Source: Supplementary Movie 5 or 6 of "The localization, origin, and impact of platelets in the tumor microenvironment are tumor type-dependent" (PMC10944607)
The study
The authors compare the presence, location and role of platelets in two mouse tumors with different microenvironments, AT-3 mammary tumors and B16F1 melanoma, using intravital imaging, tissue staining and platelet depletion.

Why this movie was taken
It is part of the basic description of platelets inside living tumors. A wild-type mouse carries a B16F1 melanoma in the dorsal skin (both candidate movies are B16F1), viewed through a skinfold chamber implanted 5 to 7 days after tumor cell injection. Green is FITC-dextran (2000 kDa), injected intravenously to show the circulation. Red is an injected fluorescent antibody to GPIX, a platelet surface protein. Single two-colour view, 99 frames; the printed clock runs from 00:00 to 08:15, most likely min:s, so about 5 s per frame. Scale bar 20 µm. The two B16F1 dextran/GPIX movies differ in magnification.

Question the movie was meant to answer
Are platelets present in the vessels of this tumor, in what form, and how do they behave relative to the vessels over time?

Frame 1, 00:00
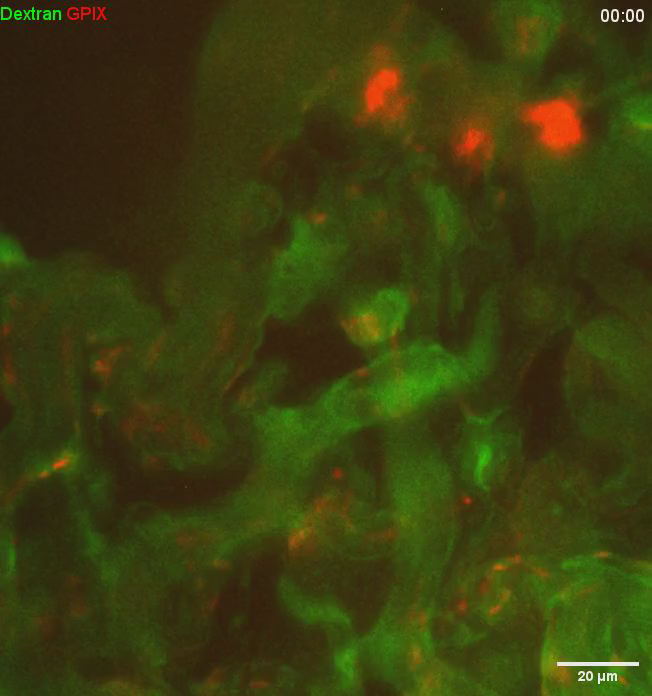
This is the blood supply of a living B16F1 melanoma, where tumor-driven angiogenesis tends to build irregular, leaky, unevenly perfused vessels. The 2000 kDa dextran is large enough to stay mostly in plasma, so it marks perfused lumens. GPIX belongs to the GPIb-IX-V complex, which lets platelets catch von Willebrand factor under flow. In healthy vessels platelets pass singly, held quiet by intact endothelium; exposed matrix or activated endothelium makes them adhere and aggregate. The movie asks which of these happens here, and whether any deposits persist, grow or break away.

At the start, dextran fills a branching, uneven network, including a channel roughly 12–17 µm wide through the middle, between dark, dextran-poor areas that are probably tumor cells and stroma. Haze outside clear lumens could be leaked dextran or out-of-focus vessels. Platelets are already present in several forms: specks about 2 µm across, consistent with single platelets; short rows that seem to follow vessel edges; and three intense masses, the largest about 14 µm, far too big for one mouse platelet and so probably aggregates. The masses lie in a weakly dextran-labelled region, so one frame cannot settle whether they are intravascular, attached, or antibody taken up by phagocytes.

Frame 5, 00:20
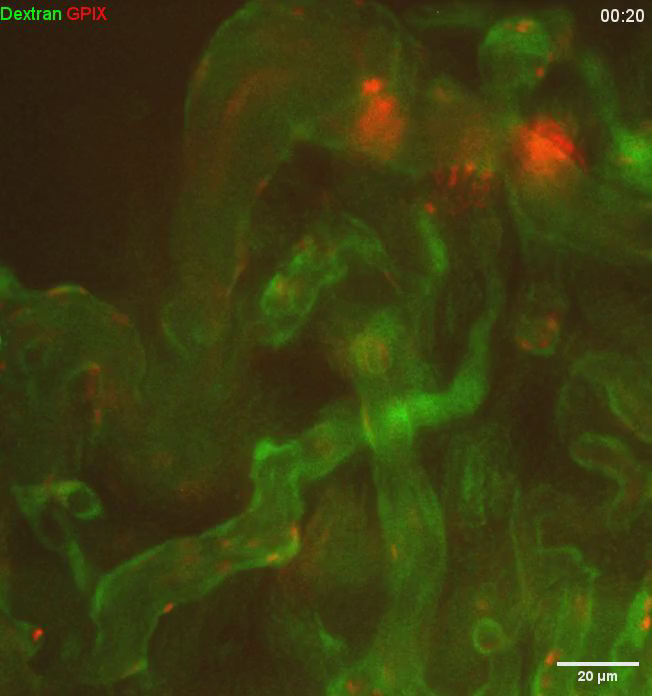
Single platelets, and once something much larger, are passing through while the three big masses hold still. Over the first 15 seconds the masses keep their shape and their place in the tissue, whereas small GPIX specks change position between time points. The striking traveller is a GPIX-positive body in a wide vessel at 00:05, about 17 µm long and 6–7 µm wide, absent 5 seconds before and after. Motion could stretch a single platelet lengthwise but not make it this wide, so this is probably a circulating aggregate; where it formed is unseen.

The abrupt change at 00:20 is mostly a shift of focal plane, so the mass that now resolves into short strands has not necessarily broken up.

The new plane clarifies the anatomy: a wide, dim vessel arches toward the masses, which appear to lie along its course. This corrects my earlier reading of that area as simply weakly labelled, and makes intravascular aggregates more likely, though not proven. Specks also lie inside and along the edges of the sharply outlined central vessel. Dextran is brightest at many vessel margins, perhaps because red cells displace plasma from the centre, or because endothelium binds dextran.

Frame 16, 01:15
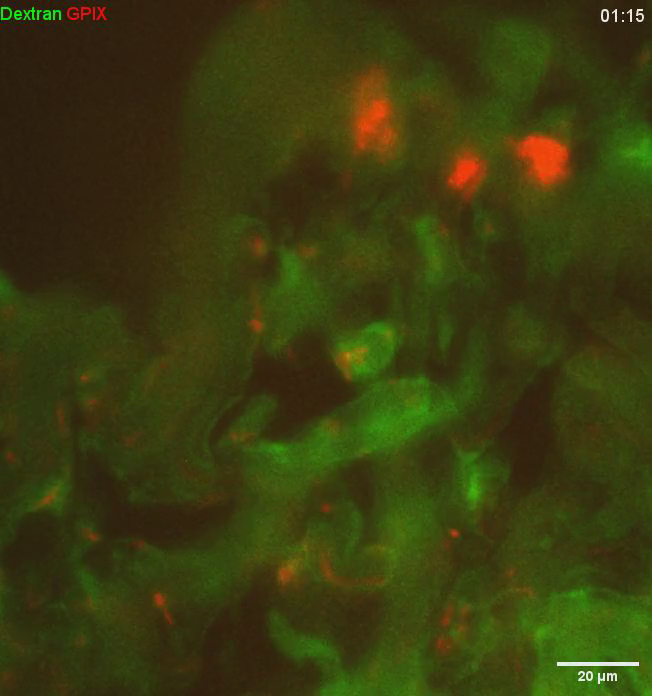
The three large GPIX masses remain anchored while smaller platelets keep changing position in the vessels around them. Over 55 seconds the masses stay put, and the middle one goes gradually from separate strands to a compact body about 8 µm across. Vessel outlines blur and new cross-sections appear over the same period, so this is mostly the focal plane moving through a mass with depth; it is not evidence of growth or contraction. The strands may be the mass's looser fringe.

Holding position next to vessels that still carry moving platelets favours firm attachment, probably through von Willebrand factor or exposed matrix, although antibody held in phagocytes would also stay still.

My split between passing platelets and fixed masses was too simple. Two small deposits seen in the opening plane return as the focus drifts back toward it: an elongated one by a narrow vessel at the tumor's left, from 00:45, and a small cluster on one side of a rounded vessel profile, from about 00:50. Being in the same places after half a minute out of view, they probably are platelets adhering at the wall in small numbers. Neither visibly grows into a large mass.

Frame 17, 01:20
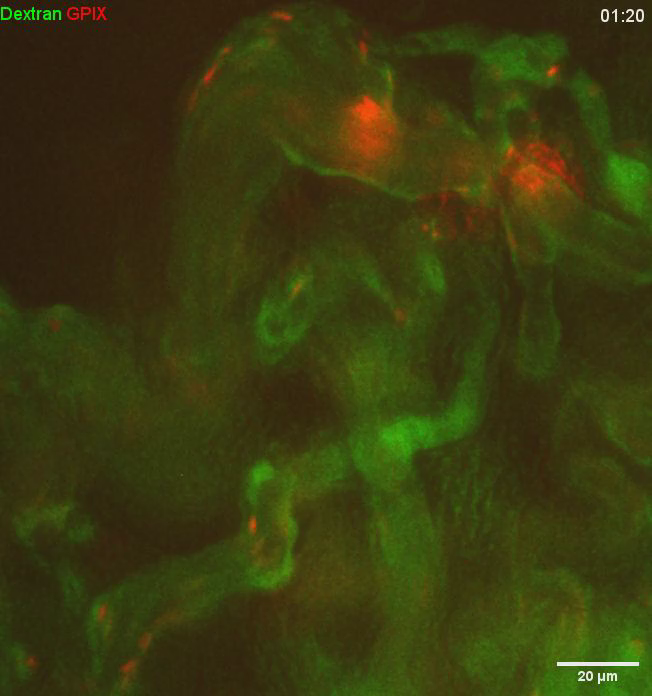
The large GPIX masses seem to relate to the tumor's vessels in different ways, and this abrupt return to a sharper plane lets us see it; nothing suggests that the masses rearranged within 5 seconds. The plane resembles the one at 00:20, so focus may be sweeping repeatedly through the tissue.

The arching vessel, about 20 µm wide, is now clearly outlined, and the left mass overlies its lumen, as expected for an aggregate inside a perfused vessel. The middle mass appears as a faint mesh just beyond the dextran-lined margin, and the right one combines a diffuse core with strands along and outside a vessel edge. My earlier suggestion that all the masses are intravascular aggregates was therefore too broad: the meshes could be platelets in an unperfused branch, platelets outside the vessel, or antibody in perivascular phagocytes.

Small elongated GPIX deposits also line the arch and the winding lower vessel, probably platelets at the endothelium; one time point cannot separate adhesion from passage.

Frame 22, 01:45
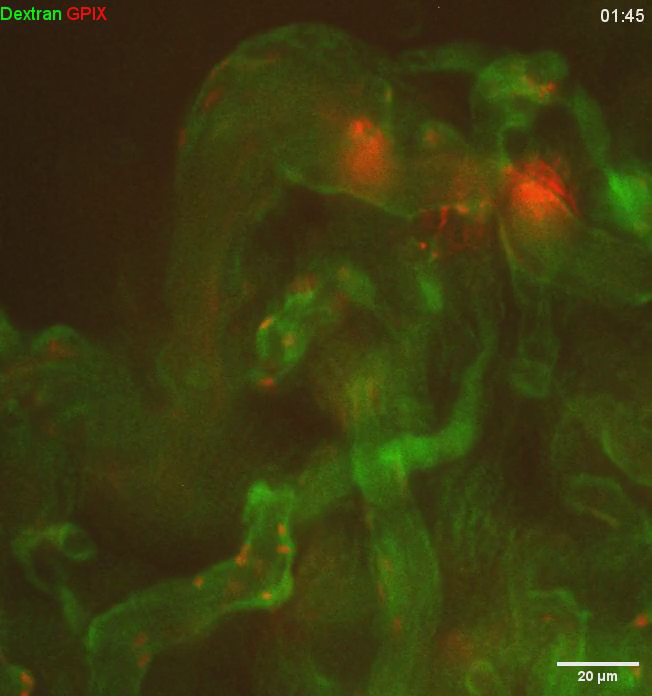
Most of the small platelets along the arch and the winding lower vessel are travelling with the blood, not settling. Their positions differ at nearly every 5-second step, which answers the question left open at 01:20: those wall-side deposits were mostly passing platelets. They still often appear near vessel edges, probably because red cells push platelets outward (margination). By 01:45 the lower vessel holds several separate specks, some rounder than the earlier elongated ones. Slower flow could explain this, but focus and sampling could too.

A few small deposits do stay. One in the narrow branch above the right mass, and another beside the middle mesh, hold their place for the full 25 seconds, so these are better candidates for adhesion.

All three large masses persist, with no visible break-up or shedding. The right mass's core looks brighter at 01:45 beside its strands, but small focus changes prevent reading that as recruitment. So continued platelet traffic coexists with stable deposits, without clear growth.

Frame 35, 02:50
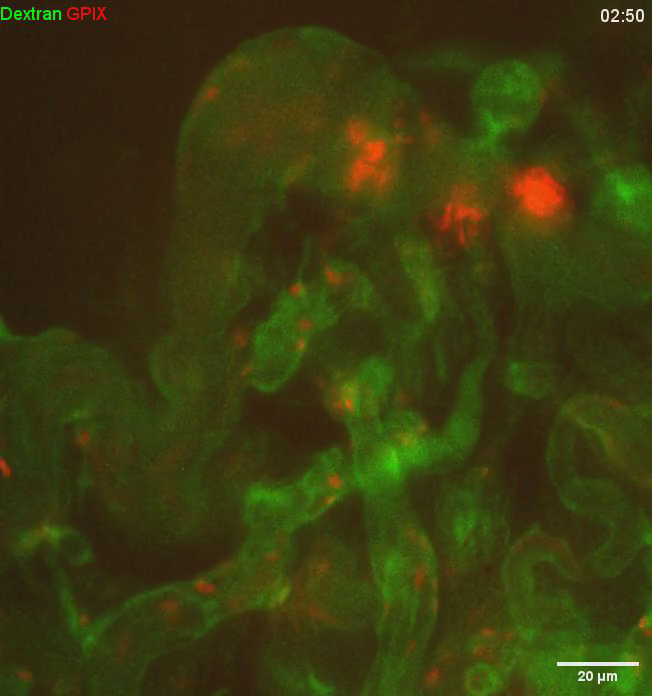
The three large GPIX deposits remain anchored for another minute, and the moving focal plane now reveals their internal structure. The left mass resolves gradually into lobes about 2–4 µm across, consistent with several platelets or small clumps packed together in the wide arch. The right mass loses its strands and sharpens into a body about 13 µm wide, while the middle mesh shows clearer strands. Vessel margins change focus over the same period, so this is probably different depths of stable deposits, not remodelling. Isolated specks near the left mass come and go, without clear recruitment or shedding.

Small platelets still change position in the arch, short looped vessel and lower vessels, so traffic continues. One deposit on the looped vessel's edge keeps its place from 02:20 to 02:50, probably adhering. The two small deposits noted at 01:45 are no longer distinct, but the change of plane prevents concluding that they detached.

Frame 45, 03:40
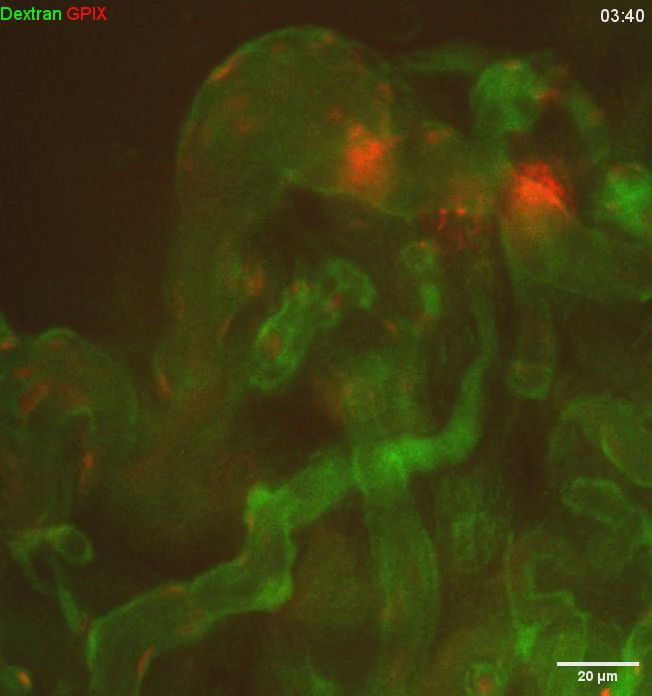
Platelets keep passing through this tumor in varying numbers, while large and some small deposits stay anchored. At 03:00 the vertical lower vessel holds a loose group of about seven platelets, gone by 03:05; usually it shows one or two, so this group stands out. The winding lower vessel carries eight at 03:25 and about two at 03:15 and 03:30, but its counts scatter little more than random arrivals would, so unstable flow is not needed to explain it. None of these groups settles into a mass.

The three masses change appearance together between 03:05 and 03:15, when the focal plane shifts. The right one again shows a diffuse core with strands, much as at 01:20, which favours a stable structure viewed at different depths. The middle mesh again lies just beyond the arch's dextran-lined margin, where short GPIX-positive rods and points persist through 03:40.

The same plane brings back, at the same sites, the two small deposits last distinct near 01:45, in the narrow branch above the right mass and beside the mesh. They had left the focal plane, not the wall, so they have probably adhered for about two minutes. The deposit on the looped vessel's edge also persists through 03:05, with blurrier signal there afterwards.

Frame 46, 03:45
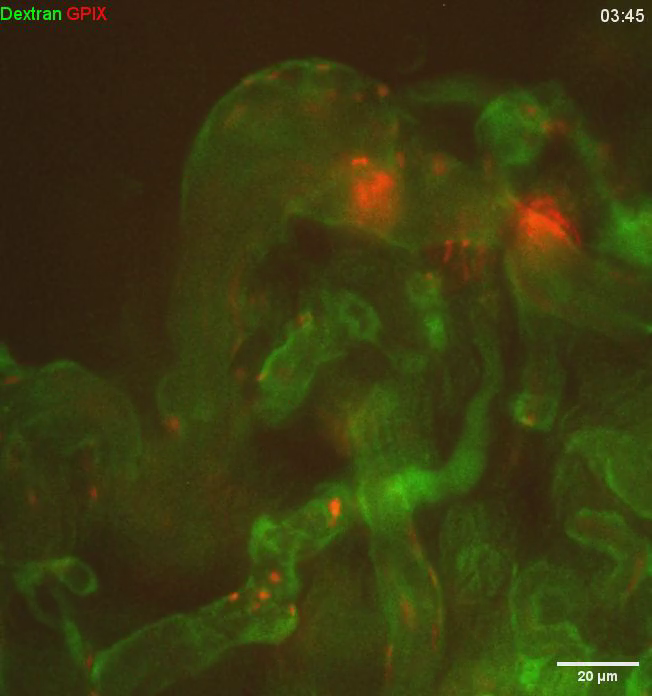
The large GPIX masses are carried along with the tumor's vessels, while circulating platelets redistribute independently. The whole tissue shifts by about 8 µm, probably through animal or chamber movement, and all three masses keep their positions relative to the neighbouring vessel walls. This supports attachment to vessel or tissue, though platelet signal held in phagocytes would travel with the tissue too.

Another group of platelets now occupies the winding lower vessel: several rounded specks about 2 µm across gather at its bend, with a brighter body about 5 µm long upstream or downstream of them, perhaps a small clump. None was there 5 seconds earlier, so this is fresh arrival, in numbers that chance passage could produce, but one time point cannot show whether they are slowing or sticking. Specks in the neighbouring vertical vessel are elongated, which may mean faster flow there.

The middle mesh still shows short parallel strands beyond the arch's margin. No mass clearly grows or breaks up.

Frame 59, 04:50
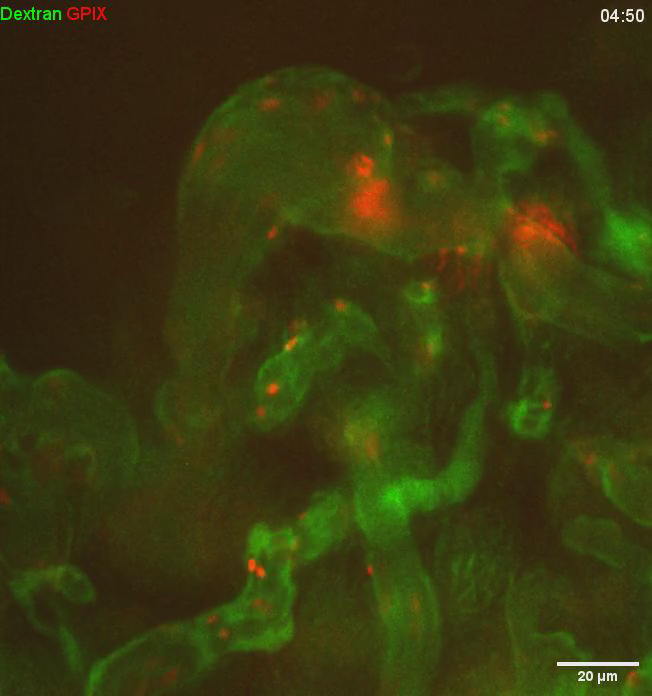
Small platelet groups keep moving through the tumor's vessels without building new masses, which settles the question left open at 03:45: the specks at the winding vessel's bend and the brighter body near them have largely cleared by 03:55, so they were mainly in transit. Fresh groups appear there later, including a close pair at 04:50. Brighter bodies up to about 5 µm long also appear briefly, in the looped vessel at 03:55 and a narrow vessel below the middle mesh at 04:40. These could be small circulating clumps, or single platelets stretched by motion.

Meanwhile several small deposits hold. One sits on the arch's inner curve from 03:50, one beside the middle mesh from about 04:05 to 04:40, and one on the inner side of the arch's descending limb from about 04:15 to 04:40. The deposit on the looped vessel's upper edge, first followed from about 02:15, is still in place at 04:40, so it has probably adhered for more than two minutes. The losses after 04:40 coincide with a focus change.

All three large masses persist. The right one turns compact, then regains its strands as focus returns, again favouring a stable structure. The left mass's upper lobe looks larger and ring-like at 04:50, but focus may explain this, so recruitment remains unproven.

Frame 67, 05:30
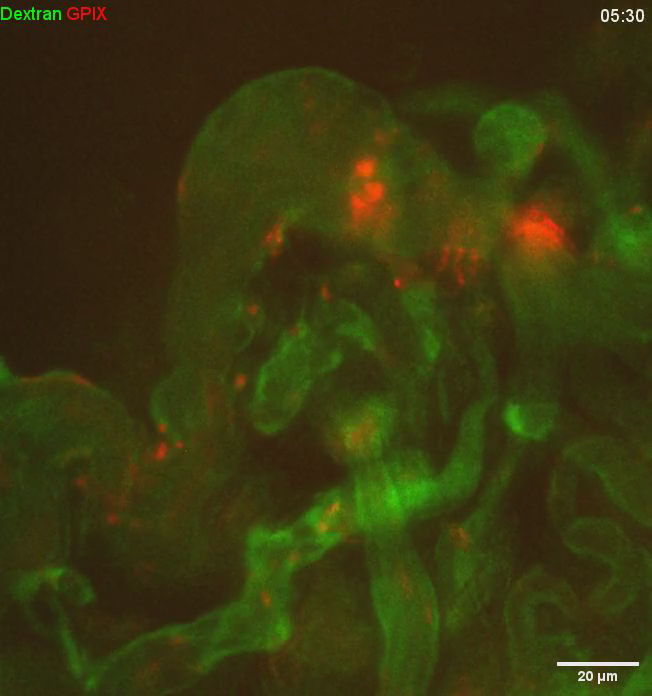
Platelets are now holding at several vessel walls as small deposits, while most others keep flowing. The one on the arch's inner curve, in place since 03:50, stays until about 05:15, dims, and at 05:30 spans several specks. This could be early recruitment, but it rests on one time point with a focus shift. Others stay on the arch's outer wall from 05:05 to 05:25 and along its descending limb from 05:10 to 05:30. The looped vessel's edge also carries an elongated deposit from 04:50 to 05:20, close to the earlier one, while platelets beside it change position; it disappears as that vessel's outline changes with focus. Such wall-holding probably reflects patchy endothelial activation or exposed matrix.

Specks recur near the arch's lower end from 05:05, and three lie there at 05:30, but I cannot tell slow rolling from successive arrivals.

The left mass's ring-like lobe is solid by 04:55 and the mass later shows separate lobes, so the apparent enlargement was probably focus rather than growth. The other two masses persist without visible shedding.

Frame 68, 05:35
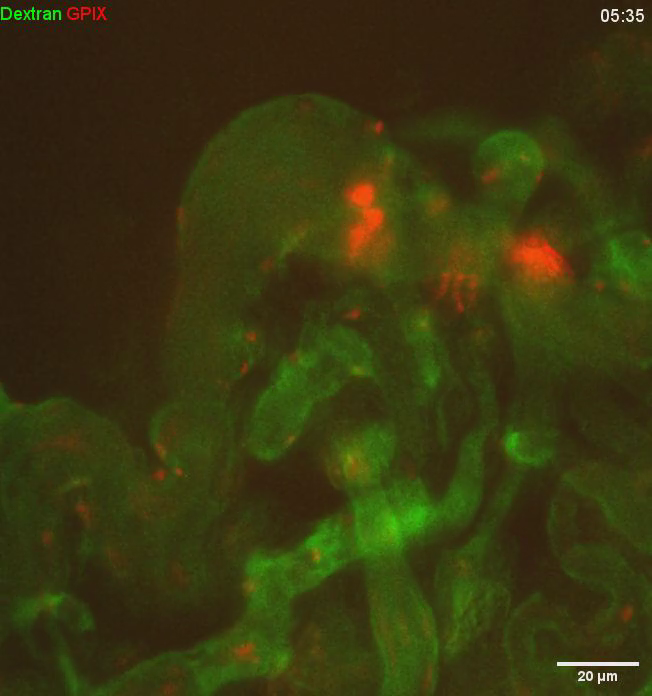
Platelets are holding at several sites while the tissue itself moves. The tumor shifts by about 7 µm, again probably from animal or chamber movement, and the three large masses travel with the neighbouring vessels. The middle mesh keeps its comb of parallel strands just beyond the arch's margin, so this structure is fixed to vessel or tissue.

The three specks at the arch's lower end also keep nearly the same arrangement once this shift is allowed for. That favours brief adhesion over rolling or successive arrivals, at least for these 5 seconds. The deposit on the descending limb also holds. The one on the arch's far outer wall is still faintly there but much dimmer than at 05:25, while a new speck about 2 µm across appears on the outer wall beside the left mass.

The multi-speck deposit on the inner curve has faded to one dim spot, which weakens my suggestion of early recruitment: it may have been passing or loosely held platelets, or have left the focal plane. Elsewhere, specks in the winding vessel are redistributed, so traffic continues. The left mass's lobes look more continuous, but focus could explain this.

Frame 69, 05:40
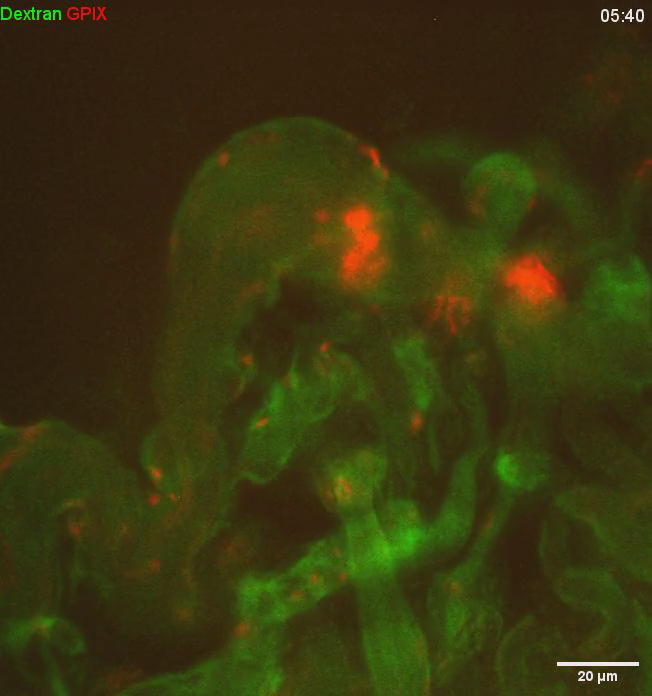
Platelets keep their hold at several wall sites while the tumor moves again, about 6 µm further in nearly the same direction as the last shift, so this is continued drift and not a return stroke. The three large masses and the middle mesh's comb travel with the vessels and do not rearrange. The three specks at the arch's lower end also keep their spacing, which extends their probable adhesion to 10 seconds and makes rolling or successive arrivals less likely. A deposit on the descending limb also holds.

On the outer wall beside the left mass, where a new speck about 2 µm across appeared at 05:35, there is now a band about 7 µm long along the margin. Passing platelets may have joined the first, but a platelet streaking past, fresh arrivals or a small focus change could look the same, so recruitment needs persistence to support it.

Elsewhere traffic continues: specks in the winding vessel are redistributed and its brighter body has gone, while single platelets appear in the narrow vessel below the mesh and beside the left mass. Whether the latter will attach is unclear.

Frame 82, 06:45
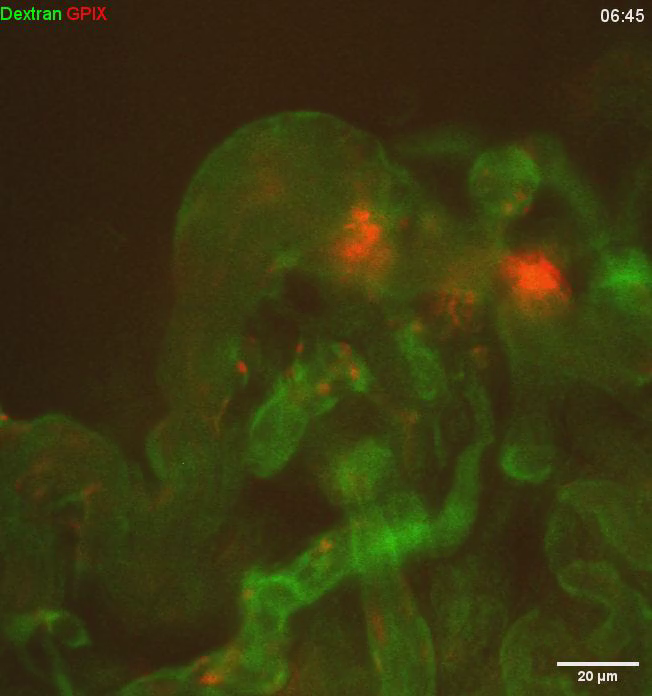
Many of the small wall deposits turn out to be short-lived, but some sites are occupied again. The band on the arch's outer wall is gone by 05:45, so I should drop the suggestion of recruitment there. Yet a small deposit holds close to that spot from 05:55 to 06:15. The three specks at the arch's lower end keep their arrangement until 05:45, about 15 seconds in all, are reduced by 05:50 and indistinct by 06:00, although focus changes could hide them. The platelet beside the left mass did not stay either. Such short stops suit the initial tethering by GPIb on von Willebrand factor, which is insufficient for firm adhesion until integrins engage (PMC4284388); that is a guess here.

Groups of platelets pass through other branches too: the rounded vessel profile fills with specks at 06:00, and the short looped vessel at 06:10 and again, near its upper end, at 06:45. These peaks are no larger than chance arrivals would give. One small deposit just below the middle mesh, faint at first, is distinct again at the same spot from 06:25, a better candidate for lasting adhesion.

All three masses persist. The left one looks smaller and blurrier at 06:45, probably from focus, as no fragments are seen leaving.

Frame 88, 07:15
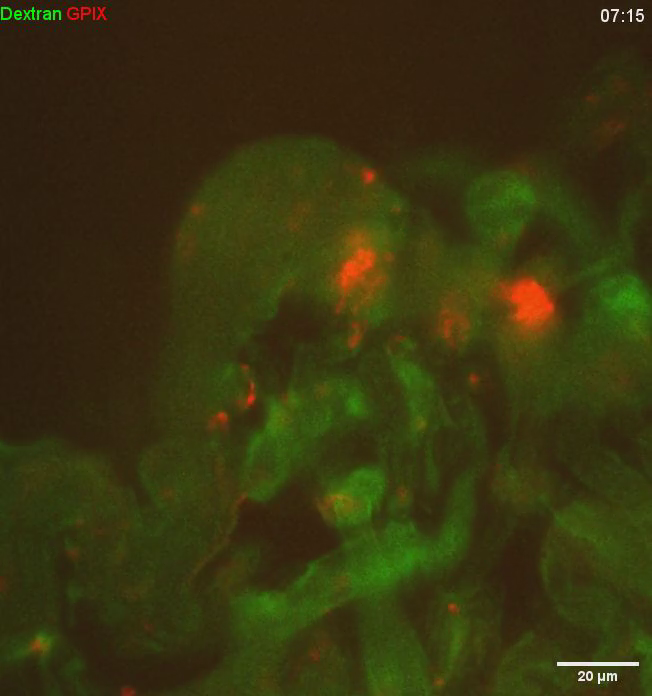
Platelets are now holding on the inner wall of the arch's descending limb, facing the looped vessel, for longer than many of the brief stops seen before. One deposit appears there by 06:50 and stays in place through 07:15, once a tissue shift of about 5 µm is allowed for. This is about 30 µm along the vessel from the three specks of 05:30, so it is a different capture site. Just beside it, where a deposit held earlier, specks come and go until a curved GPIX-positive line about 10 µm long follows the wall at 07:15, possibly several platelets in a row, though this rests on one time point. This stretch of wall therefore probably captures platelets repeatedly, with some bonds lasting. The deposit below the middle mesh also persists and moves with the tissue, strengthening the case for lasting adhesion.

The left mass shows strands and a separate piece about 5 µm long below it at 07:15. These could be its fringe, new recruitment or a fragment, but focus changes too. The other masses persist, and specks in the looped vessel still turn over.

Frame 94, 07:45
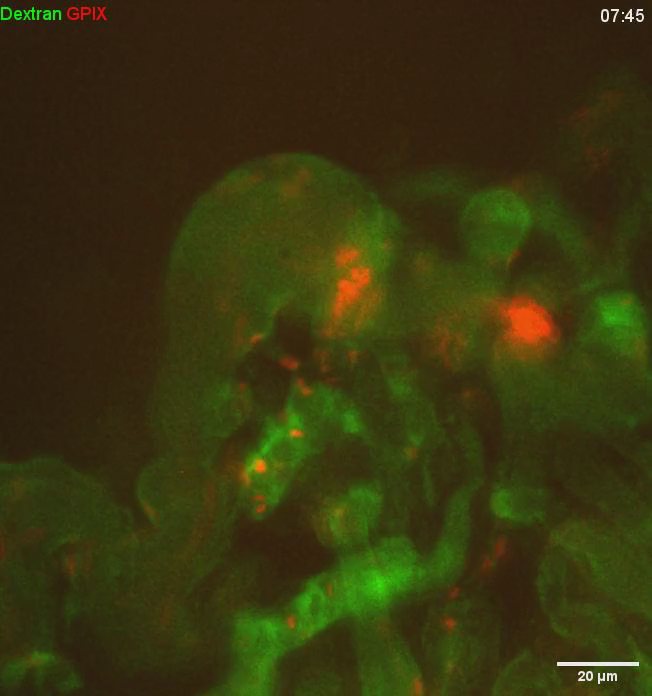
Platelets keep streaming through the tumor's small vessels, while the hold on the arch's descending limb proves limited or passes out of view. The curved GPIX-positive line there is still present at 07:20, so it was not merely a passing streak. At 07:25, when tissue and focal plane shift, the line is gone and a bright body about 7 µm long lies where the adjoining deposit was; by 07:30 it too is gone. That deposit thus held for roughly 35 seconds; detachment and defocus remain possible.

The short looped vessel carries specks in changing positions from 07:25, and several occupy it at 07:45, another passing group rather than a growing deposit.

The piece below the left mass is no longer separate at 07:20, when the mass itself extends downward. With no fragment seen travelling away, it was probably fringe. All three masses persist, and the right one briefly regains strands at 07:25. The deposit below the mesh remains only faintly visible, so its attachment is less certain now.

